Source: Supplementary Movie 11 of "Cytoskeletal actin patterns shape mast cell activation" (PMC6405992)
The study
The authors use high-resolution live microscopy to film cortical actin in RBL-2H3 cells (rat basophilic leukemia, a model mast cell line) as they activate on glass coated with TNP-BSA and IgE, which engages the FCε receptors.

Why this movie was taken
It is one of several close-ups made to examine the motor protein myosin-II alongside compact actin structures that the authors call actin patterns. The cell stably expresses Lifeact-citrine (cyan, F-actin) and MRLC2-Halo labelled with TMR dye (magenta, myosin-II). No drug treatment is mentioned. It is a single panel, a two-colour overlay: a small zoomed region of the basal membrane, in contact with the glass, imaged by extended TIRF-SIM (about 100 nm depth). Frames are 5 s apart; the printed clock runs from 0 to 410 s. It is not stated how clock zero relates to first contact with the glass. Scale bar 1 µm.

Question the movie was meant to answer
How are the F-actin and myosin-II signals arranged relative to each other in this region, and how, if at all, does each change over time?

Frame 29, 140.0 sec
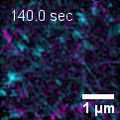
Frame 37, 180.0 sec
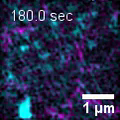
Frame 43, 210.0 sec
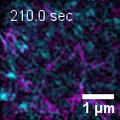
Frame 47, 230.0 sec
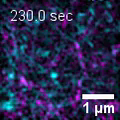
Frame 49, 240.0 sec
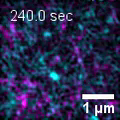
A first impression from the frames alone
An actin ring alternates with a filled form, then grows a tail and shrinks in place. Seen: F-actin is a ring at 165 s, compact at 170 s, a ring about 0.4 µm across with a dark centre at 175 s, filled and brighter by 180 s, tailed at 185 s and dim by 210 s, without internal MRLC2 enrichment. Inference: a vortex-to-aster change is possible, but ring, fill, tail and shrinkage would also fit actin coating a fused secretory granule or driving compensatory endocytosis. Mast cell granules are of this size order. An actin coat that closes without myosin-II would differ from the actomyosin coats described on large granules in some exocrine cells.

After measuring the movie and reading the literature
Actin spot briefly shows a hole, then fades
One bright actin spot in an activating mast cell moved about 0.4 µm, showed a shallow closed hole in one 5-second frame, filled in and faded without gathering myosin-II; small holes like this are common among the actin spots of the same cell, and nothing in the movie marks a granule.

The ring was described from a crop that cut the object off. Movie 11 is a window of Movie 9 (correlation 0.93), and Movie 9 shows it whole. A compact actin spot appears at 155 s, stretches at 160 s, is a crescent at 165 s, a lopsided blob at 170 s, a ring at 175 s, filled at 180 s, and fades between 190 and 210 s. Only 1 of 5 frames from 165 to 185 s is a closed ring, and barely: the hole is 18 grey levels deep, where a control ring in Movie 5 gives 26-42 in six of the frames tested. This is one event in one cell, and repeated alternation is not shown.

Two more parts of the description fail. Tails are present from 165 s and point west, south-east, north and south-east in turn, so the tail is not a late event. The spot moves about 0.43 µm between 165 and 185 s and shrinks in place only afterwards. The myosin statement holds in its narrow form: no enrichment. In none of 10 frames does MRLC2 inside differ from random placements, so neither enrichment nor depletion is shown.

The simplest reading is an ordinary actin pattern. In the central zone of the same cell, 53 of 83 frames contain at least one comparable closed hole, though some are gaps between foci. In another cell (Movie 5, 1 of 3 other-cell movies) one ring gains a spur, becomes a spot and vanishes. The paper shows such rings in Fig. 1e and reports their change to asters; HeLa vortices of 500 nm are also known, driven by Arp2/3 and not myosin (PMC5316839). What does not fit is the turning tail and the lack of symmetrical arms. Arp2/3 was not imaged in this object, and 5 s sampling cannot follow a conversion, so the mechanism is untested.

Granule coating is not supported. No cargo, membrane or fusion marker is present; annexin V lies mostly where actin is poor, with some overlap at the cavity edge; and the paper's secretion site is a lasting 1 µm opening. Since actin foci here generally show no myosin-II enrichment (204 focus outlines, mean difference +0.3), its absence cannot distinguish this object from the actomyosin coats of other cells (PMC4359923, abstract only). A moving vesicle with an actin tail is possible but unmarked.

What is left as new is one moving, tailed example of a known class, with a hole near the resolution limit. Interest is low.

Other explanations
1. Two or three adjacent foci leaving a gap, or SIM blur of a moving object, as the origin of the single-frame hole: about 40%. It concerns how the hole arises and overlaps with the main reading. For: shallow hole in one frame while the object moves, near resolution; hits of an earlier detector were often gaps. Against: a partial hollow at 165 s, true lasting rings in Movie 5. Testing needs faster frames or raw SIM data.
2. Actin on a moving vesicle (endosome or macropinosome) with a turning tail: about 15%. For: displacement and tail directions. Against: no membrane or cargo marker (test cannot be run); a second spot to the south-east persists and fades separately, so the tail may be a bridge to a neighbour.
3. Actin coat on a fused granule, or compensatory endocytosis: about 5%. For: size order and cell type; some foci at the cavity edge overlap annexin V (Movie 12). Against: annexin V lies mainly in actin-poor areas, and the paper's secretion site is an opening about 1 µm wide that stays open. Fusion, acidification and membrane tests cannot be run here. Absence of myosin-II does not discriminate: foci in general lack it.

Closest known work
Nearest opened: PMC6405992 (source; text and figures): same cells, ring-like to aster-like patterns, Arp2/3 positive, myosin-II negative. Left over here: one object with a shallow single-frame hole, 0.43 µm displacement and a turning tail.
PMC5316839 (opened by passages): HeLa actin vortices 500±50 nm, ring-like, rotating, filaments emerging from the ring, Arp2/3-dependent and myosin-independent, changing to asters or stars. Same: size and myosin independence. Differs: cell type; no displacement with a turning tail in the passages read.
Abstract or opening only: PMC4359923, actin coats with myosin II on fused lamellar bodies in alveolar type II cells; PMC3388092, Lifeact-EGFP and granule coats in pancreatic acinar cells; PMC8794916, actin rings at Weibel-Palade body fusion in endothelium; PMC5708734, cortical actin clusters and nodes. These have identified fusion or a different cell type.
Searches for actin rings at exocytosis or comet tails in mast cells returned no matching paper; that is not proof of absence.

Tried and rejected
Automatic ring detector in Movie 9: 373 hits in 254 tracks, 192 of one frame; gallery showed many gaps between lamellipodial bundles or foci, so not used as frequency; its Movie 5 counts have the same weakness. A first version returned pictures but no numbers. Two hole tests failed on the visible ring and their zeros mean nothing. The whole-image fill test passed its control and replaced them; its 202 holes are per-frame detections and still include gaps.
My earlier hint of mild myosin depletion at 185-195 s was tested and is not supported (percentiles 0.07-0.15). The claim that foci exclude myosin is also not supported by my measure (84 of 204 below surround, mean +0.3): only absence of enrichment is. Peak brightness not used because the core is clipped. Movie 5 is described as 200 ms per frame, yet 122 frames run from an open to a closed network, so its events are given in frames.

